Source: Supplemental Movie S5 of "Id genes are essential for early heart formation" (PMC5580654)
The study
The authors test what Id proteins, regulators that act by antagonising bHLH transcription factors, do in early heart formation, using mouse and human embryonic stem cells, frog embryos and mouse embryos. In the human part, H9 embryonic stem cells stably overexpressing mouse Id1 are differentiated, and the progenitors obtained at day 5 are kept in basal medium without added cytokines until day 15.

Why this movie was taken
It is part of the physiological testing of the day 15 cultures. The cells are loaded with VF2.1.Cl, a voltage-sensitive fluorescent dye (brighter when the membrane depolarises), shown in greyscale. Single panel; this should be the control condition, without isoproterenol, which the text assigns to the next movie. The paper gives high-speed optical recording at 100 frames per second; the file has 1000 frames. No clock or scale bar is printed.

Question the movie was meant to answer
Does the membrane-voltage signal change over time in these cells, and if so, with what timing and where in the field?

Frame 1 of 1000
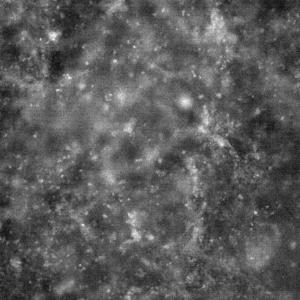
The culture is a crowded, probably multilayered sheet of human cells at day 15, grown from Id1-overexpressing progenitors left without added cytokines. Id proteins sequester bHLH partners, and the study asks whether this steers cells toward heart. If cardiomyocytes have formed, their membranes should fire action potentials: in heart muscle generally, sodium and L-type calcium currents depolarise the cell, potassium currents restore rest, and gap junctions pass the excitation to neighbours. Immature stem cell-derived cardiomyocytes often pace themselves, so beating could occur without isoproterenol. VF2.1.Cl sits in the plasma membrane, where depolarisation relieves its quenching, so an action potential should appear as a brief brightening, shared across the field if the cells are coupled.

Dye labels the sheet unevenly, with hazy patches, fine puncta and a few compact bright bodies, and individual cell borders are hard to follow. This pattern probably reflects membrane amount, overlapping layers and uptake, with puncta perhaps being internalised dye or debris and the round bright bodies rounded or dying cells above the focal plane. A bright cell is therefore not necessarily a depolarised one. One frame cannot tell rest from mid-action potential; only change within the same cells can, and contraction may add movement to that signal.

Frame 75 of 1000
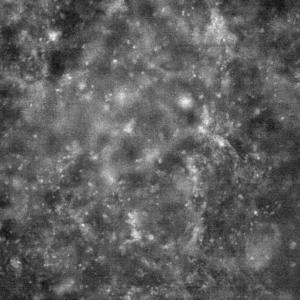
The cells fired one shared action potential and then returned to rest, without isoproterenol, and the excitation crossed the field as a wave. VF2.1.Cl stays near its starting level through frame 33. The upper right cells brighten first, between frames 35 and 37, the centre by frame 39 and the lower left by frame 41. Excitation thus enters from the upper right and takes about 4 file frames to cross, probably through gap junctions, with sodium and L-type calcium currents likely carrying the upstroke. The dye stays above half height for about 10 file frames and is back at baseline near frame 53, probably through potassium currents.

The round bright body starts to move almost with the upstroke, is pulled farthest near frames 39 to 41, is still displaced at frame 50 when the dye has dimmed, and is nearly back by frame 61. Contraction thus outlasts depolarisation, as calcium-triggered shortening would. Tissue that barely moves brightens too, so motion alone cannot explain the signal. If distinct images are 10 ms apart, the bright phase lasted about 50 ms; if file frames are, about 100 ms. One event cannot yet establish rhythm.

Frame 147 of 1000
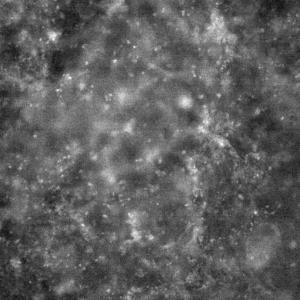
The cells rested, then fired a second shared action potential along the same path, so the first was not an isolated event. VF2.1.Cl is at baseline through frame 109. The upper right cells brighten between frames 111 and 113, the centre by frame 115 and the lower left by frame 117; by frame 123 the signal has fallen to about half, and it is almost at rest by frame 129. The same order of arrival in two beats supports conduction through coupled cells from a source at or beyond the upper right.

The round bright body is displaced from frame 113 to beyond frame 123, first up and to the right, then up and to the left, and is almost back by frame 135. Contraction therefore overlaps depolarisation and outlasts it; movement may alter local brightness but is unlikely to explain the widespread, ordered rise.

The two beats are about 76 file frames apart, or 0.38 s if distinct images are 10 ms apart and 0.76 s if file frames are. Without isoproterenol, spontaneous pacemaking is likely; a regular rhythm needs a third beat.

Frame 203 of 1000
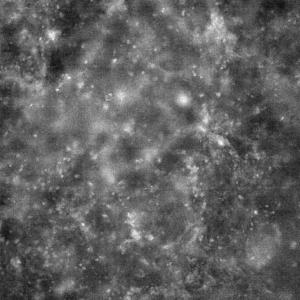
The cells rested and then fired a third shared action potential, so the culture now shows a repeating rhythm without isoproterenol. VF2.1.Cl stays near baseline through frame 187. The upper right cells are fully bright at frame 189, the centre at frame 191 and the lower left at frame 193, so the wave again runs from upper right to lower left; most of the signal has gone by frame 203. The two intervals are about 76 and 77 file frames: near 160 beats per minute if distinct images are 10 ms apart, near 80 if file frames are.

At frame 189, when the upper right cells are already depolarised, the round bright body has barely moved. It is pulled up and to the right by frame 191, is farthest out at frames 193 to 195, and is still displaced, now up and to the left, at frame 203 when most of the dye signal has gone. Contraction therefore starts within a few file frames of excitation and outlasts it, as expected if calcium entry and release during the action potential drive shortening.

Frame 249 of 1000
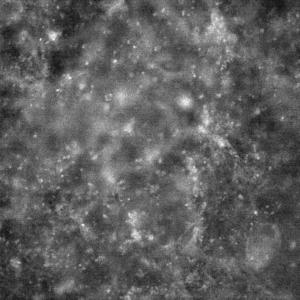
The cells finished the third beat and then stayed at rest, so this interval covers relaxation and the pause between action potentials. The dye signal left over in the left and lower sheet at frame 203 fades to near baseline by about frame 211, and over the same step the round bright body and its neighbours make most of their return, settling fully over the next several frames. Most of the relaxation thus takes about 10 file frames, 50 to 100 ms on the two possible time bases, probably as calcium is pumped back into the sarcoplasmic reticulum and exported.

From frame 211 to 249 neither voltage nor position changes visibly, and a fourth beat has not come early; the same rhythm predicts it near frames 265 to 267. In pacemaking cells generally, HCN current and calcium-driven sodium-calcium exchange slowly depolarise the membrane during such pauses. Averaged over the sheet, the dye does creep up, by only about 3% of an action potential. That may be slight depolarisation, but tissue still settling after contraction could do the same.

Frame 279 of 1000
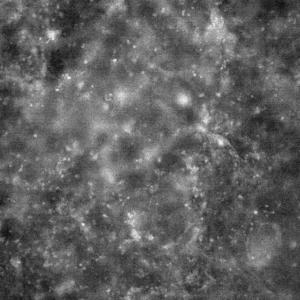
The cells fired a fourth shared action potential on schedule, and the spread of excitation is plain. VF2.1.Cl is at rest at frame 261. The upper right corner begins to brighten at frame 263, the upper right part of the sheet is fully bright at frame 265 while the centre is still dark, the centre follows at frame 267 and the lower left at frame 269, when the upper right is already dimming. Because the upstroke itself arrives in this order, as in the earlier beats, differences in repolarisation cannot explain it. The wave probably passes from cell to cell through gap junctions, from a source at or beyond the upper right corner.

The round bright body has only begun to move at frame 265, is fully displaced by frames 267 to 269 and remains so at frame 279, when most dye signal is gone. Voltage leads contraction slightly, supporting calcium-triggered shortening over a motion artefact.

The mean period is about 76 file frames. At 10 ms per distinct image the bright phase would be about 50 ms at half height, below the shortest (65 ms) in a survey of 780 stem cell-derived cardiomyocytes [PMC9800870]; at 10 ms per file frame, about 100 ms would be short but within that range.

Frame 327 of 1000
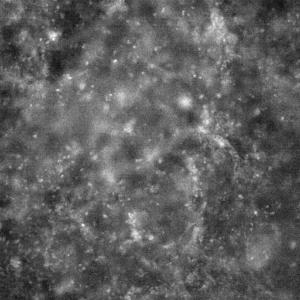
The cells relaxed from the fourth beat and then rested. The round bright body and the structures around it, still displaced at frame 279, are almost back in place by frame 287, and the faint dye signal left in the left sheet fades over the same step. The quick return resembles that after the third beat and probably combines calcium removal with elastic recoil of the surrounding cells and matrix. The bright body may simply be carried by contracting neighbours.

From frame 295 to 327 VF2.1.Cl shows no new brightening or early extra beat; the sheet average creeps up by only about 3% of an action potential, too little to tell slow depolarisation from settling tissue. Rest therefore fills at least half of the roughly 76-frame cycle, and the visible depolarisation about a quarter or less, proportions that hold whatever the true frame rate. Sodium and calcium channels probably recover from inactivation during this pause, before the next wave arrives. The established rhythm predicts a fifth beat near frames 338 to 348.

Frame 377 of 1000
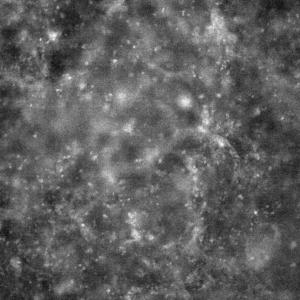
The cells fired a fifth shared action potential inside the predicted window, then relaxed and rested. VF2.1.Cl is at baseline at frame 337. The upper right cells are bright at frame 339, the centre at frame 341 and the lower left at frame 343, so the wave has already covered the whole sheet at frame 344; the signal has mostly faded by frame 352 and is back to rest by frame 360. The unchanged direction and steady timing suggest one dominant source at or beyond the upper right, probably without competing sites.

The round bright body and nearby structures are displaced by frame 341, stay so at frame 352 as the dye fades, and are nearly back by frame 360. Contraction again outlasts most of the depolarisation, and full recovery of position and dye signal gives no sign of fatigue or light damage so far.

Five beats give a mean period of about 76 file frames, the latest interval being about 74, predicting the next near frames 413 to 416.

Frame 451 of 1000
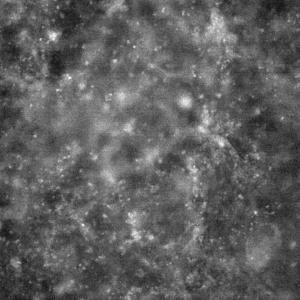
The cells fired a sixth shared action potential, again followed by full recovery. VF2.1.Cl stays at baseline through frame 409; the upper right cells are bright by frame 411, the centre by frame 413 and the lower left by frame 415, and the signal is almost back to rest by frame 426. The latest interval is about 73 file frames, after 77 at its longest, so the rhythm is steady but not strictly fixed. A wander of a few per cent is compatible with one spontaneous pacemaker.

The rise is again strongest in the upper, left and central sheet and weaker toward the lower right, even relative to each region's own resting dye, although the lower right cells do respond in every beat. Excitable cardiomyocytes may be unevenly distributed, possibly mixed with non-muscle cells, but out-of-focus light could also dilute the signal.

The round bright body is displaced at frame 414, remains so at frame 426 after most of the dye signal has gone, and is nearly back by frame 439. Contraction thus again outlasts depolarisation. Voltage and position then stay quiet through frame 451.

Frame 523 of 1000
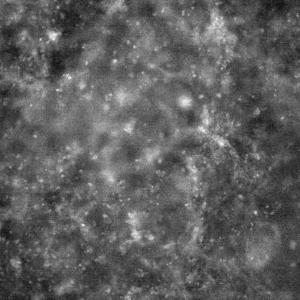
The cells fired a seventh shared action potential and recovered fully. VF2.1.Cl stays at baseline through frame 483; the upper right cells are bright at frame 485, the centre at frame 487 and the lower left at frame 489. The signal has almost faded by frame 499 and is at rest from frame 511. The same regions respond again, more weakly toward the lower right, so the active area and the upper-right-to-lower-left path look stable from beat to beat.

The contraction has two phases. The round bright body and several other structures in the upper and left sheet are pulled up and to the right at frames 487 to 489, toward the cells excited first; by frame 499 the body is still displaced upward but now to the left, and by frame 511 it is nearly back. Earlier beats show the same path. Upper right cells may shorten first and those to the left later, following the wave. But the leftward pull peaks some 12 file frames after the rightward one, longer than the 4 or so the wave needs to cross, so slower shortening or elastic recoil probably contributes.

The timing still favours one dominant source and predicts the next beat near frames 559 to 563.

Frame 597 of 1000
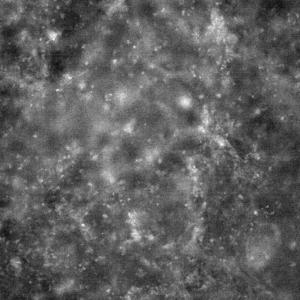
The cells fired an eighth shared action potential within the predicted window, then recovered and rested. VF2.1.Cl is at baseline through frame 557; the upper right cells are bright at frame 559, the centre at frame 561 and the lower left at frame 563. The signal is largely faded by frame 572 and back to rest by frames 585 to 597. The lower right again responds weakly.

The contraction repeats the path of the earlier beats. The round bright body is pulled up and toward the upper right between frames 559 and 563, lies to the left but still high at frame 572, and is nearly back by frame 585. Because the path recurs in every beat, it is a real feature of the contraction: muscle on the two sides may shorten in sequence, probably following the excitation wave, although recoil could still account for the leftward phase.

The mean period is about 75 file frames, with single intervals from 73 to 77, predicting the next beat near frames 633 to 637. An unchanged wave direction and so small a wander make competing pacemakers less likely.

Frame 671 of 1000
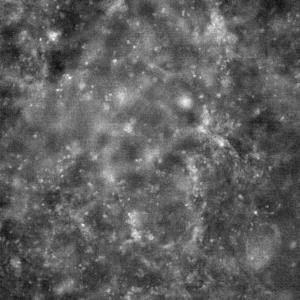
The cells fired a ninth shared action potential in the predicted window, again crossing from upper right toward lower left. VF2.1.Cl is at rest through frame 631. At frame 633 the upper right cells are nearly fully bright while the rest of the sheet is still dark; at frame 635 the centre is rising and the lower left still dark, and by frame 637 the whole sheet is depolarised. By frame 646 the upper right cells are near baseline while the left cells are still clearly bright, and all are at rest by frame 659. The upstroke itself arrives in sequence, so earlier repolarisation is not needed to explain the pattern, and the curved front points to a source at or beyond the upper right corner.

The round bright body has barely moved at frame 633, so motion cannot easily explain that early brightening. It is pulled up and to the right by frame 637, lies upward and to the left at frame 646 and is nearly back by frame 659, again placing most of the contraction after depolarisation.

The latest interval is again near 75 file frames, predicting the next beat near frames 707 to 712.

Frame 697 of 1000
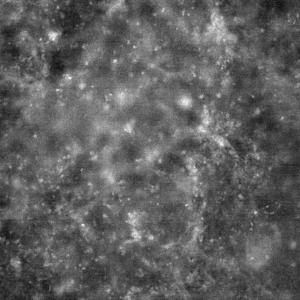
The cells stayed at rest between the ninth and the expected tenth action potential. From frame 671 to 697 VF2.1.Cl shows no event beyond frame-to-frame flicker, and the round bright body and its neighbours hold their resting positions. With the sheet already quiet at frame 659, this pause has lasted at least 38 file frames, about half the cycle, as after earlier beats.

No small secondary brightening or twitch appears. In other heart muscle cells, calcium overload can cause such afterdepolarisations through sodium-calcium exchange, so their absence here suggests that calcium is cleared well enough between beats, although small or local events could escape the dye. The sheet average creeps up by only a few per cent of an action potential during the pause, and the upper right cells, where excitation arrives first, show no steeper ramp that would mark them as pacemakers. They are therefore probably driven by a source beyond the field, unless its drift is too small to detect.

The tenth beat is still expected near frames 707 to 712.

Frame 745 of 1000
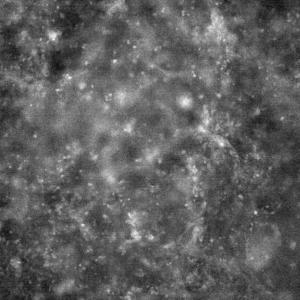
The cells fired a tenth shared action potential on schedule, then recovered fully. VF2.1.Cl is still at baseline at frame 707; the upper right cells are bright at frame 709, the centre at frame 711 and the lower left at frame 713. The signal is mostly faded by frame 721, when some remains in the left cells, and it is at rest from frame 729. The visible depolarisation therefore lasts less than a third of the cycle. The left cells linger mainly because excitation reaches them about 2 to 3 file frames later than the upper right, not because their action potentials are clearly longer.

The round bright body moves up and slightly right at frame 713, lies slightly left but still high at frame 721, and is nearly back by frame 729. Every beat so far has followed that path, so the contraction itself is repeatable, whether sequential shortening or recoil shapes it.

The latest interval is between 75 and 76 file frames and the mean remains about 75, predicting the next beat near frames 783 to 787. Rate and response have held without isoproterenol, so pacing is probably intrinsic to the culture and gives a stable baseline for the drug test.

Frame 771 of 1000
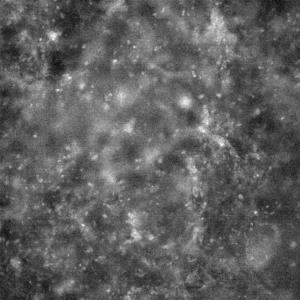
The cells stayed at rest between the tenth and the expected eleventh action potential. From frame 745 to 771 VF2.1.Cl shows no event above frame-to-frame flicker, and the round bright body and its neighbours keep their resting positions, so neither an action potential nor a contraction is visible. Counting from frame 729, the pause has lasted at least 42 file frames, more than half the cycle.

The upper right cells, where excitation arrives first, again show no early brightening, which still fits a source beyond the field. Potassium currents probably hold most cells near their resting potential until that drive returns. In immature stem cell-derived cardiomyocytes the inward rectifier that steadies rest is often weak, so many can drift toward threshold by themselves; here the sheet average rises by only a few per cent of an action potential after contraction ends. The uncalibrated dye cannot say whether that is voltage or slow mechanical settling, nor give the resting voltage itself.

The next beat is still expected near frames 783 to 787.

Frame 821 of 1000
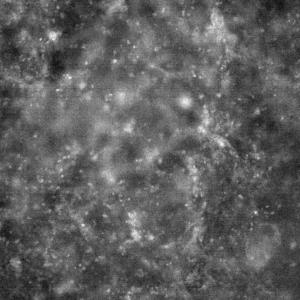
The cells fired an eleventh shared action potential within the predicted window, then repolarised, relaxed and rested. VF2.1.Cl is still at baseline at frame 781; the upper right cells begin to brighten at frame 783 and are fully bright at frame 785, the centre follows at frame 787 and the lower left at frame 789. The signal has mostly faded by frame 796 and is at rest from frame 804. The direction of spread is the same as in the earlier beats.

The round bright body is pulled up and to the right at frame 788, lies to the left but still high at frame 796 as the dye fades, and is nearly back by frame 804. Shortening again outlasts most of the depolarisation, consistent with calcium-driven contraction.

Ten intervals have passed without a missed or extra beat, all between about 73 and 77 file frames. One source, probably beyond the field, still explains this best, and the next beat is expected near frames 858 to 862.

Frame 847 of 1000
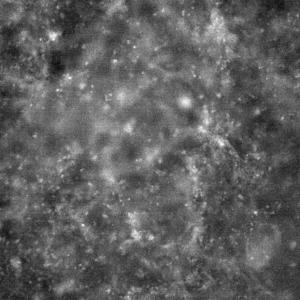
The cells stayed at rest between the eleventh and the expected twelfth action potential. From frame 821 to 847 VF2.1.Cl shows no event above frame-to-frame flicker, and the round bright body and its neighbours hold their positions, so no action potential or contraction is visible. Counting from frame 804, this pause has lasted at least 43 file frames, more than half the cycle, as after earlier beats.

The upper right cells again show no early brightening, which still fits a wave arriving from outside the field. A spontaneous pacemaker is not the only possible source: in cultured heart monolayers, circulating waves also occur [PMC10487143], and one passing along a closed path could re-excite each region at a nearly constant interval, from the same side, with true rest in between. This small field cannot separate the two, though a spontaneous pacemaker remains the simpler guess.

The next beat is still expected near frames 858 to 862.

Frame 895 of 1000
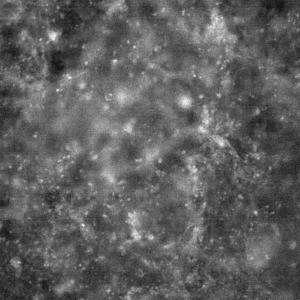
The cells fired a twelfth shared action potential within the predicted window, then repolarised, relaxed and rested. VF2.1.Cl is at baseline at frame 855; the upper right corner starts to brighten at frame 857 and the upper right cells are fully bright at frame 859, the centre by frame 861 and the lower left by frame 863. The signal has mostly faded by frame 871 and is at rest from frame 879. The wave again runs from upper right to lower left.

The round bright body is pulled upward at frame 863, lies slightly left but still high at frame 871, and is nearly back by frame 879.

The peaks of all twelve beats agree within about 5%, with no alternation of strong and weak responses. In other heart tissue, fast rates can produce such alternans when calcium handling or channel recovery lags. Its absence suggests that these cells reset adequately between beats, though subtle or local differences could be missed. The next beat is expected near frames 932 to 936.

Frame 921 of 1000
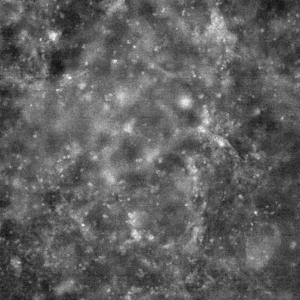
The cells stayed at rest between the twelfth and the expected thirteenth action potential. From frame 895 to 921 VF2.1.Cl shows no event above frame-to-frame flicker, and the round bright body and its neighbours hold their positions, so neither an action potential nor a contraction is visible. Counting from frame 879, this pause has lasted at least 42 file frames, more than half the cycle, as before.

The upper right cells again show no early brightening, so whatever restarts each beat still probably acts outside the field. This quiet interval cannot separate a spontaneous pacemaker from a circulating wave, but the isoproterenol test might help. In stem cell-derived cardiomyocytes imaged with this dye, isoproterenol speeds beating [PMC5641590]; in pacemaking heart cells generally, beta-adrenergic stimulation does so by raising cAMP, which enhances HCN and calcium currents. A circulating wave's period depends more on path length, conduction speed and refractoriness, so it would probably change less.

The next beat is still expected near frames 932 to 936.

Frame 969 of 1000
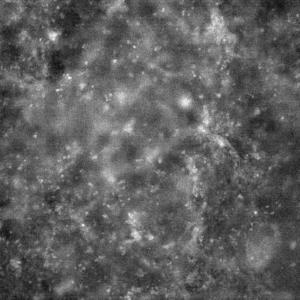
The cells fired a thirteenth shared action potential on schedule, then repolarised, relaxed and rested. VF2.1.Cl is at baseline at frame 929; the upper right cells are bright at frame 931, the centre at frame 933 and the lower left at frame 935. The signal has mostly faded by frame 945 and is at rest from frame 953. The wave has now crossed in the same direction in every beat.

The round bright body is pulled upward at frame 937, lies slightly left but still high at frame 945, and is nearly back by frame 953, so contraction again outlasts most of the depolarisation.

Twelve intervals average about 75 file frames and wander slowly between 73 and 77 without a steady trend, and the undiminished peak argues against obvious light damage. At 10 ms per distinct image the rate is about 160 beats per minute, near the fast extreme of a large survey of stem cell-derived cardiomyocytes [PMC9800870]; at 10 ms per file frame it would be about 80, still brisk but more typical, so the absolute rate stays open. The next beat, near frames 1005 to 1009, should fall after the movie ends.

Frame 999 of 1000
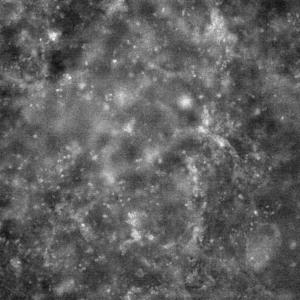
The cells stayed at rest through the end of the movie. From frame 969 to 999 VF2.1.Cl shows no event above frame-to-frame flicker and the round bright body keeps its resting position. Counting from frame 953, this last pause spans at least 46 file frames without an early beat, as the rhythm predicted.

Over the whole recording, membrane voltage changed in thirteen shared action potentials, about 75 file frames apart, strongest in the upper, left and central sheet and weaker toward the lower right. Every one entered from the upper right and reached the lower left about 4 file frames later. Contraction began almost with the upstroke and outlasted most of each depolarisation. This is the behaviour of electrically coupled, contracting cardiomyocytes, active without isoproterenol and driven by a source probably outside the field.

The movie does not settle the absolute rate, whether that source is a pacemaker or a circulating wave, or, without a comparison culture, whether Id1 caused the cardiac fate.

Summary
The culture behaves as a coupled sheet of contracting cardiomyocytes. VF2.1.Cl reported thirteen shared action potentials without added isoproterenol, with half-rise near frames 37, 113, 190, 266, 340, 413, 487, 560, 635, 710, 785, 859 and 932. The mean period is about 75 file frames (single intervals 73 to 77): roughly 0.37 s (160 beats per minute) if distinct images are 10 ms apart, or 0.75 s (80 per minute) if file frames are.

In each beat a wave of depolarisation enters from the upper right and reaches the lower left about 4 file frames later, probably through gap junctions. Membranes depolarise abruptly, probably through sodium and L-type calcium currents, stay above half height for about 10 file frames and return to rest by about 15 to 18, probably through potassium currents. Contraction begins almost with the upstroke, outlasts most of the voltage signal and is nearly over by about 25 frames after onset. This fits calcium-triggered shortening, although calcium was not measured. The cells then rest for more than half the cycle. Peak responses stayed within about 5% to the end, with no missed or extra beats and no alternation.

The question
Yes, membrane voltage changes repeatedly, and the movie shows this clearly. The dye brightens by roughly 10 to 20% in every region, including tissue that hardly moves, so motion alone cannot explain it. The signal is strongest in the upper, left and central sheet and weaker, but present, toward the lower right.

Timing in file frames and direction are clear: all thirteen beats spread from upper right to lower left (for example frames 263–269 and 633–637). Absolute rate is only partly answered. At 10 ms per distinct image the half-height duration would be about 50 ms, below the shortest (65 ms) among 780 stem cell-derived cardiomyocytes [PMC9800870]; about 100 ms, at 10 ms per file frame, would fall within that range and is more plausible. Conduction speed cannot be given without a scale bar. Whether Id1 caused this fate cannot be judged without a comparison culture.

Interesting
1. Every wave arrives through the upper right with a curved front, and those cells show no steep ramp before it. The source may be a pacemaker or circulating wave at or beyond that corner. The interval wanders slowly between 73 and 77 frames, and in the next movie, which the text assigns to isoproterenol, a different field beats every 57 file frames; if both share a time base, that is about 30% faster, which favours a pacemaker. Confidence: high for direction, low for source. Test: wide-field activation mapping, then HCN block or a conduction-interrupting cut.

2. The lower right sheet responded weakly in every beat (about 12% against 20% in the upper right). It may contain fewer cardiomyocytes, or more out-of-focus light. Between beats the whole sheet also brightens by about 2 to 4% of an action potential, which could be slow depolarisation or tissue settling. Confidence: high for both patterns, low for cause. Test: stain the recorded field for cardiac troponin T, connexin 43 and non-muscle markers.

3. In every beat the round bright body and several other structures in the upper and left sheet moved up and right, then left, before returning. The leftward pull peaks about 12 frames after the rightward one, longer than the wave takes to cross, so sequential shortening alone may not explain it; elastic recoil may add. Confidence: high for the path, low for its cause. Test: image calcium and strain together, then repeat the voltage recording with blebbistatin.

